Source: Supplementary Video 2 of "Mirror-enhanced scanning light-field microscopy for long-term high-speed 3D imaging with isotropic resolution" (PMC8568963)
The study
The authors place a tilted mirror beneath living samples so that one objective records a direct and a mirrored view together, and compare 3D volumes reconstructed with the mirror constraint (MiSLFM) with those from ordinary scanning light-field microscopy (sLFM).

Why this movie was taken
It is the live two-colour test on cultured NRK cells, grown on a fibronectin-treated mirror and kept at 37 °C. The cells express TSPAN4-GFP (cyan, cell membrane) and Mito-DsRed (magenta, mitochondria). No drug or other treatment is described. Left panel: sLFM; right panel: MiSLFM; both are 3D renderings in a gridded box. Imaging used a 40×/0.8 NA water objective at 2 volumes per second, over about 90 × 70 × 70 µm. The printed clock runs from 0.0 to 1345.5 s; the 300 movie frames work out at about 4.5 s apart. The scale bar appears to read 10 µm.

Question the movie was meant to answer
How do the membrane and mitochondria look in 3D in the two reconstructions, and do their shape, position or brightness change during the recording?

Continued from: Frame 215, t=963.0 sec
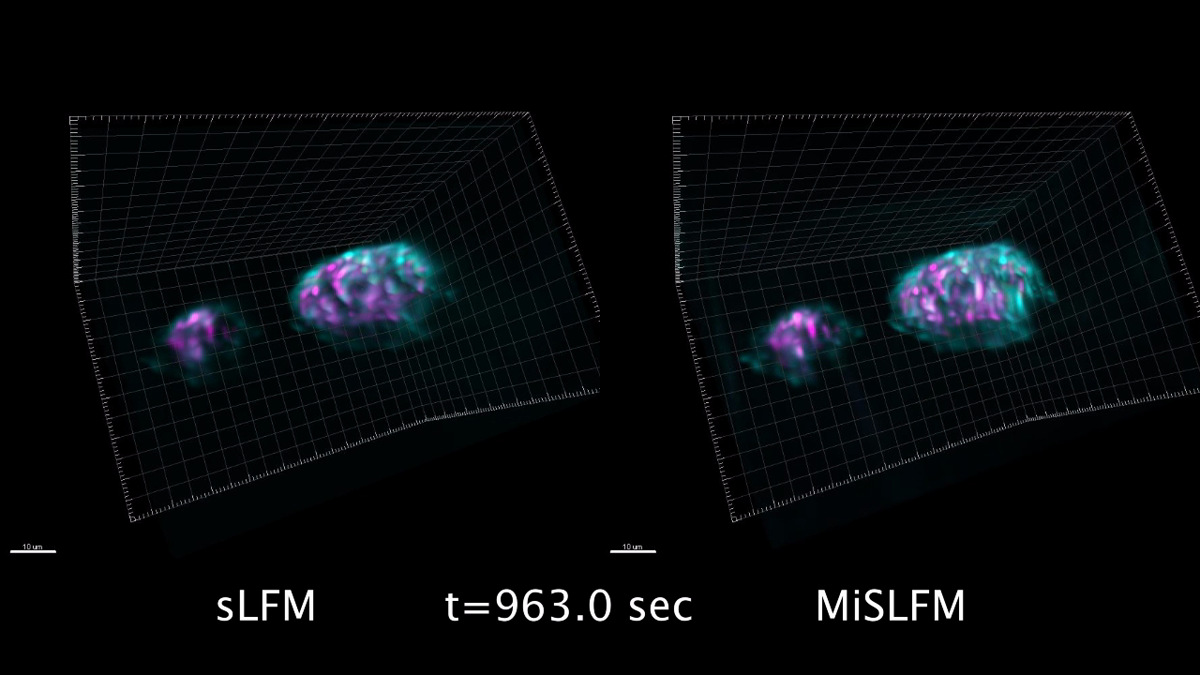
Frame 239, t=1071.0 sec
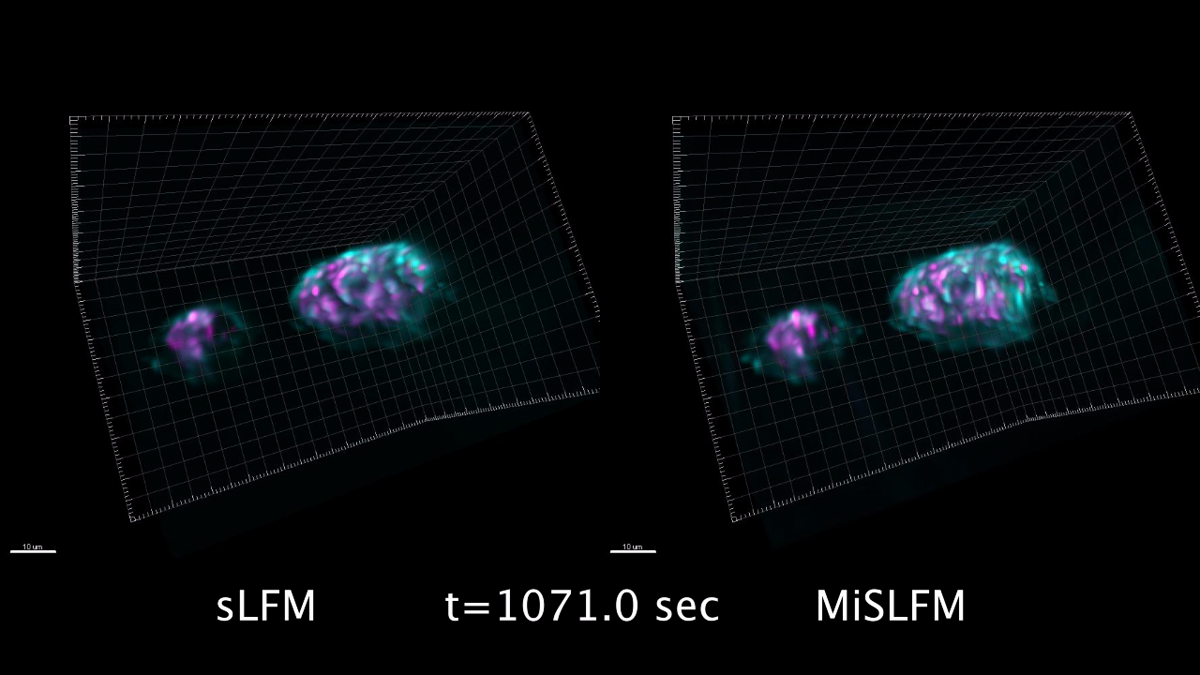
The smaller cell again gathers TSPAN4 at its outer edge. Of the pair of spots there at 963 s, the one nearer the cell brightens from about 980 s, and both persist through 1071 s. Membrane has probably gathered into a short fold or protrusion tip, or TSPAN4 has clustered within it. This is the same site as the gathering near 700 s, so the change recurs, and sLFM shows it too. In other work, NRK cells concentrate TSPAN4 in migrasomes on retraction fibres, and migrasomes can also form without migration when a stationary cell body retracts (PMC12408842). No fibre is resolved here, so that identity remains a guess.

The larger cell also gains a compact TSPAN4 spot, on the outer edge of its far-end projection, from about 970 s; it stays in place and brightens through 1071 s. A membrane fold, a vesicle or an early migrasome could all look like this. Meanwhile the skirt dims and its edge draws in a little further, so a slight retraction may be under way.

The larger cell's mitochondrial streak persists, and the gap beside it looks rounder, probably because neighbouring mitochondria have shifted. In the smaller cell, the top of the cluster and the side facing the larger cell both stay bright.

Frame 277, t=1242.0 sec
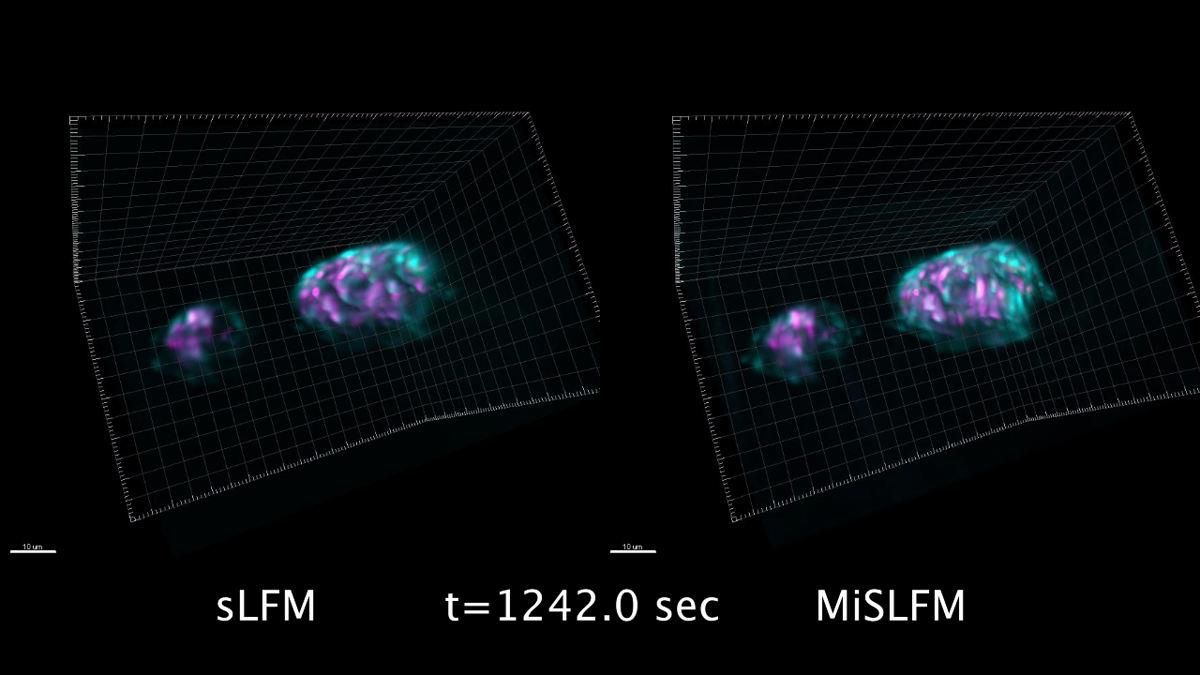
Both cells are remodelling at their edges. At the smaller cell's outer edge, the inner TSPAN4 spot becomes brightest at about 1130 s as its partner fades, then weakens to a dimmer, more diffuse spot by 1242 s. A fold or protrusion tip has probably begun to relax, letting TSPAN4 spread; tilting or movement in depth could look similar. On the side facing the larger cell, the membrane arc becomes more patchy after about 1180 s. The mitochondrial spot on that side fades from about 1090 s and stays weaker, while the top of the cluster stays bright, favouring local repacking.

In the larger cell, the compact TSPAN4 spot on the projection is brightest near 1110 s and then persists in place. Its persistence fits a stable membrane domain or a migrasome-like swelling better than a passing vesicle, but no fibre is resolved. Beside the base of the projection, a mitochondrial spot emerges faintly from about 1100 s and is bright by 1242 s; mitochondria have probably moved outward there or come into view from another depth. The skirt's bright outer rim disappears by about 1150 s and its edge sits lower on the cell's flank, consistent with slight retraction or thinning. The mitochondrial streak and rounded gap persist.

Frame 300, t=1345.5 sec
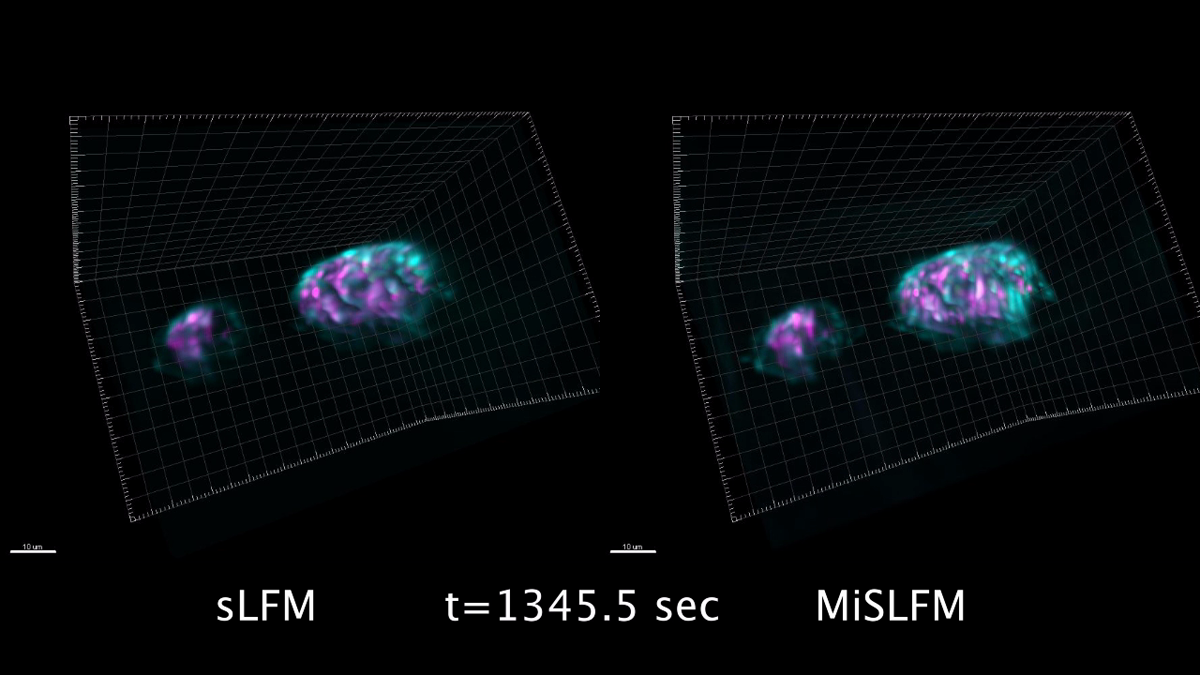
The smaller cell tightens its TSPAN4 at the outer edge once more. The dimmer spot of 1242 s brightens again to about 1300 s, then eases by 1345.5 s, and sLFM shows the same rise. With the gatherings near 700 and 1130 s, this makes a third peak at one site. It favours a membrane fold or protrusion tip that repeatedly tightens and relaxes, probably through local actin forces, though clustering of TSPAN4 or a small tilt could look similar. That cell's mitochondria stay clustered, and the top of the cluster remains bright.

The larger cell keeps its mitochondrial streak, rounded gap and projection, and the compact TSPAN4 spot on the projection persists. The mitochondrial spot beside the projection's base brightens further to about 1296 s and also appears in sLFM, so an organelle has probably moved outward or changed depth there.

Over 22 minutes, neither cell visibly spreads, migrates or rounds up, but the larger cell's skirt has thinned and its edge has drawn in by one or two micrometres in this view. Persistent Mito-DsRed and TSPAN4 over the cell's top argue against severe bleaching. Stable adhesion with local mitochondrial repacking and slight edge retraction fits the whole recording.

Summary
Two NRK cells stay anchored to the fibronectin-coated mirror for 22 minutes, probably held by integrin adhesions and cortical actin, while their contents and surfaces shift locally. TSPAN4-GFP outlines each cell, and Mito-DsRed shows mitochondria confined within it. In the larger cell, an upright mitochondrial streak and a gap beside it are present from the first frame to the last; the gap clears and rounds after about 700 s. Its projection changes from a rib to a triangular sheet by 427.5 s and carries a persistent TSPAN4 spot from about 970 s. Its skirt thins and draws in by one or two micrometres in this view, mostly after 800 s, and a mitochondrial spot appears beside the projection's base after about 1100 s. In the smaller cell, the mitochondrial cluster shifts about half a micrometre toward the larger cell near 526 s and returns by 634 s, so its spots dim and recover in place. TSPAN4 gathers at that cell's outer edge three times, with peaks near 700, 1130 and 1300 s. Microtubules and actin probably drive these movements, but neither is labelled.

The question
The movie answers partly. In both reconstructions, TSPAN4 forms a shell around clustered mitochondria. MiSLFM separates membrane, mitochondrial clumps and gaps more clearly, and keeps the skirt and the smaller cell's faint edge visible (0, 634.5 and 1345.5 s). Cell position hardly changes. Shape changes slightly, at the projection and skirt. Mitochondria rearrange and brighten or dim locally, while total Mito-DsRed in the rendering stays within about 10% of its starting level. TSPAN4 falls about 8% over the larger cell, most strongly in the skirt (about 20%), while its upper surface loses about 5%, mostly early. One fixed, display-scaled view cannot separate true movement from tilt or depth shifts, prove which reconstruction is more accurate, or resolve fusion and fission.

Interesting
First, TSPAN4 repeatedly gathers at one site on the smaller cell's edge, and a separate spot persists on the larger cell's projection as its skirt draws in. These could be membrane folds under fluctuating actin tension, TSPAN4 clusters or early migrasomes, which can form without migration when a cell body retracts (PMC12408842). I am fairly sure of the recurrence, because both reconstructions show it, but unsure of the cause. Imaging with a second membrane dye and an F-actin marker, with and without mild actin inhibition, would separate folds from clusters; a longer recording would show whether a fibre forms.

Second, the larger cell's mitochondrial streak persists for the whole recording while the smaller cell's cluster shifts. Some mitochondria may be tethered or bundled on microtubules. I am sure of its persistence, less sure of its true length, because axial blur could extend it. Super-resolution imaging with labelled microtubules, then nocodazole, would test this.

Third, the rounded gap beside the streak (963, 1345.5 s) could be a vacuole, part of the nucleus or simply mitochondria-free cytoplasm. My confidence in its identity is low; DNA and endolysosomal dyes would distinguish these.

